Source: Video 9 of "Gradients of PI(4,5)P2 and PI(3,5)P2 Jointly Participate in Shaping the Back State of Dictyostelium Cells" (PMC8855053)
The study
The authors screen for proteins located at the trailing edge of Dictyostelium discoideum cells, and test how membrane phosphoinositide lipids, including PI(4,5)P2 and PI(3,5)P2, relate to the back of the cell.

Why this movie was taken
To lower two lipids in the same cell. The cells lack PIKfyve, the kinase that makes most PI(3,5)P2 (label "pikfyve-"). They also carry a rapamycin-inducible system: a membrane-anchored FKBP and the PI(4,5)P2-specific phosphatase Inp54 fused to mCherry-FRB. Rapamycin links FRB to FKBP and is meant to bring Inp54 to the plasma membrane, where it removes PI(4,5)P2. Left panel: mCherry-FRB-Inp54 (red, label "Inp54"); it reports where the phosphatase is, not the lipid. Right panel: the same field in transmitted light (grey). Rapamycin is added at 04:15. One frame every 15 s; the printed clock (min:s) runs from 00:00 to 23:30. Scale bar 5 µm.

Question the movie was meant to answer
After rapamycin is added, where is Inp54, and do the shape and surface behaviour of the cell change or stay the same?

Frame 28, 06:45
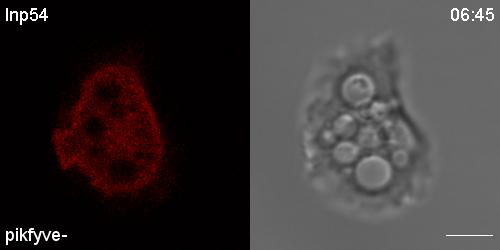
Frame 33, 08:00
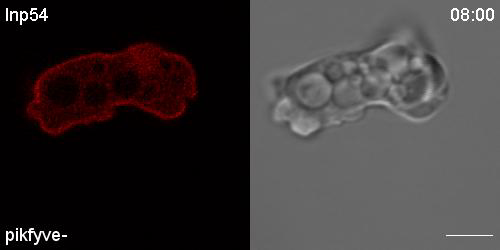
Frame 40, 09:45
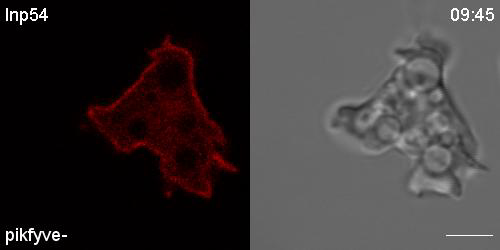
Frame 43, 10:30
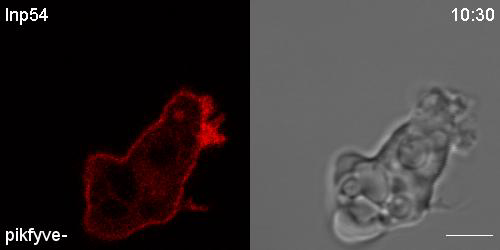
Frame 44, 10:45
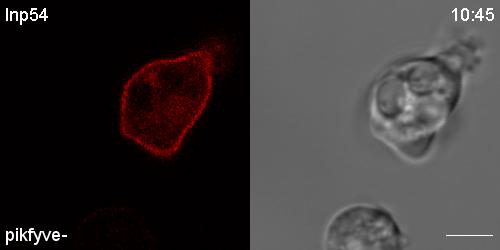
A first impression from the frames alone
Repeated switching between a flat, all-round sheet and a compact or elongated bulging cell. Seen: a blurred, vesicle-poor skirt surrounds the cell at 06:00-06:45, 17:15-17:30 and 20:15, and the cell is broad and ragged at 14:00-14:45. Each state is followed by compaction or elongation, with bulges in the later cycles. The baseline has no such skirt. Gaps between clear spreads are irregular, about 3-8 min, with partial spreads near 09:15 and 12:00. Known: lowering PI(4,5)P2 with Inp54 makes some Dictyostelium cells fan-shaped or oscillatory. Inference: the signalling and cytoskeletal network may fire over the whole perimeter, then collapse into contraction. The first spread begins while recruitment is still partial.

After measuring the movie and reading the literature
Amoeba alternates between spreading flat and bulging
After an enzyme that destroys one membrane lipid was pulled to its surface, one amoeba clearly spread out flat three times, with two weaker events, and drew in and bulged between them; this resembles a lipid-loss behaviour already described, here in a cell its authors used to illustrate blebbing.

The tests that would settle this cannot be run: contact area was not imaged, no vehicle or FRB-only control is supplied, and no other movie has Inp54 recruited in a freely moving cell. Two tests came out against the reading: no period was found, and the 20:15 spread has no area gain.

What is seen is in one cell. Before rapamycin it is a rounded amoeba with a few leaf-like pseudopods, and its projected footprint stays at 153±12 um2, never above 175. I scored six later spreads. Three are clear, averaging 216-228 um2; two are partial, at 193 and 209; the sixth is only a ragged ring, at 140. A true all-round skirt is plain in two of the clear ones, near 06:30 and 17:15. Between events the cell draws in, elongates and bulges, but 17 of 48 frames outside the events are also above the baseline maximum, so 'cycling' is loose. Focus change may contribute at 17:15, where the interior loses sharpness; at 06:00-06:30 it does not and vacuoles keep their places.

Timing cannot be pressed. A strong rhythm would have been found, a weak one would not. Fig. S8B has a panel that the movie lacks, and its times imply about five missing frames.

The biology is mostly known. Inp54 recruitment makes signalling waves run in all directions, and giant cells oscillate (PMC6413885); oscillatory cells spread with actin and contract with myosin (PMC8666840). The source paper cites this mode for wild type, counts a fan-shaped/oscillatory class of about 35% by eye in this genotype, and pictures the skirted states of this cell without marking them. Fig. 4H shows the lipid-dependent protein Teep1 already leaving the membrane within 2-3 min in latrunculin-treated cells, so an early first spread is plausible. That Ras, PIP3 or actin fire all round here is untested: the movie reports only the phosphatase.

What is left is that one cell shown as an example of blebbing also has oscillator-like spreads. The bolder idea, that blebs belong to the contraction phase, is weak. Blebs follow 6 of 6 spreads within 1-4 frames and never share a frame with one, but they precede spreads just as closely, and bleb frames are not significantly smaller or shrinking faster than other frames. I rate this a new case of a known kind.

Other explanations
1. Random spreading, seen because the post-rapamycin record is longer (about 12%). For: 4 min baseline, baseline footprint already drifts from 141 to 175, no period, 17 of 48 non-spread frames also large. Against: the 3 clear events average 216-228 um2, 5-6 baseline SD above the mean.
2. Focus change exposing a basal skirt that was always there (about 8%). For: skirt is blurred; interior sharpness falls to 63-79 at frames 70-73 against 113 at baseline, so event 17:15 is not protected. Against: at frames 25-27 sharpness is 112-146, vacuoles keep their places and footprint rises. Contact area, the deciding test, cannot be measured here.
3. Added liquid or rapamycin itself (about 8%). For: first spread follows addition by about 1.5 min; no vehicle control. Against: broad states return 10 and 13 min later.
4. Neighbour contact (about 2%). May help the 11:30-14:45 plateau; no neighbour touches at 06:00 or 17:15.

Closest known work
Nearest opened: PMC6413885 (Miao 2019). Same: Inp54 recruitment, waves expanding in all directions, giant cells synchronising into an 'oscillator'; it cites the 2017 paper for keratocyte-like and oscillatory cells. Differs: PIKfyve intact, reporters imaged, no blebs in passages read.
PMC8666840 (Ghabache 2021, opened). Same: spread-contract cycle. Differs: strongly periodic, myosin at the membrane in contraction; no bleb result in passages read.
PMC6799977 (Cao 2019, opened): model and experiments on amoeboid, keratocyte-like and oscillatory modes; no Inp54 or bleb result in passages read.
PMC8855053 (source, opened): same genotype, oscillatory class counted, same cell pictured.
PMC9563996 (not opened): amoeboid/keratocyte switching with high Ras. Miao et al. 2017 was not found in the searches and not read.
Left as new: only that one cell shown as an example of blebbing also has oscillator-like spreads.

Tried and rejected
First footprint measure merged neighbours; replaced with watershed, which still includes out-of-focus blobs (frame 91, 255 um2, is blur). Skirt coverage by angle: no separation from baseline. Periodicity: not significant in footprint or red area, with limited power. Onset regularity (CV 0.13): not claimed, unblinded and crossing missing frames. Blebs as the contraction phase: three area tests negative. Searches for bleb/wave coupling: no title or abstract returned stated it.

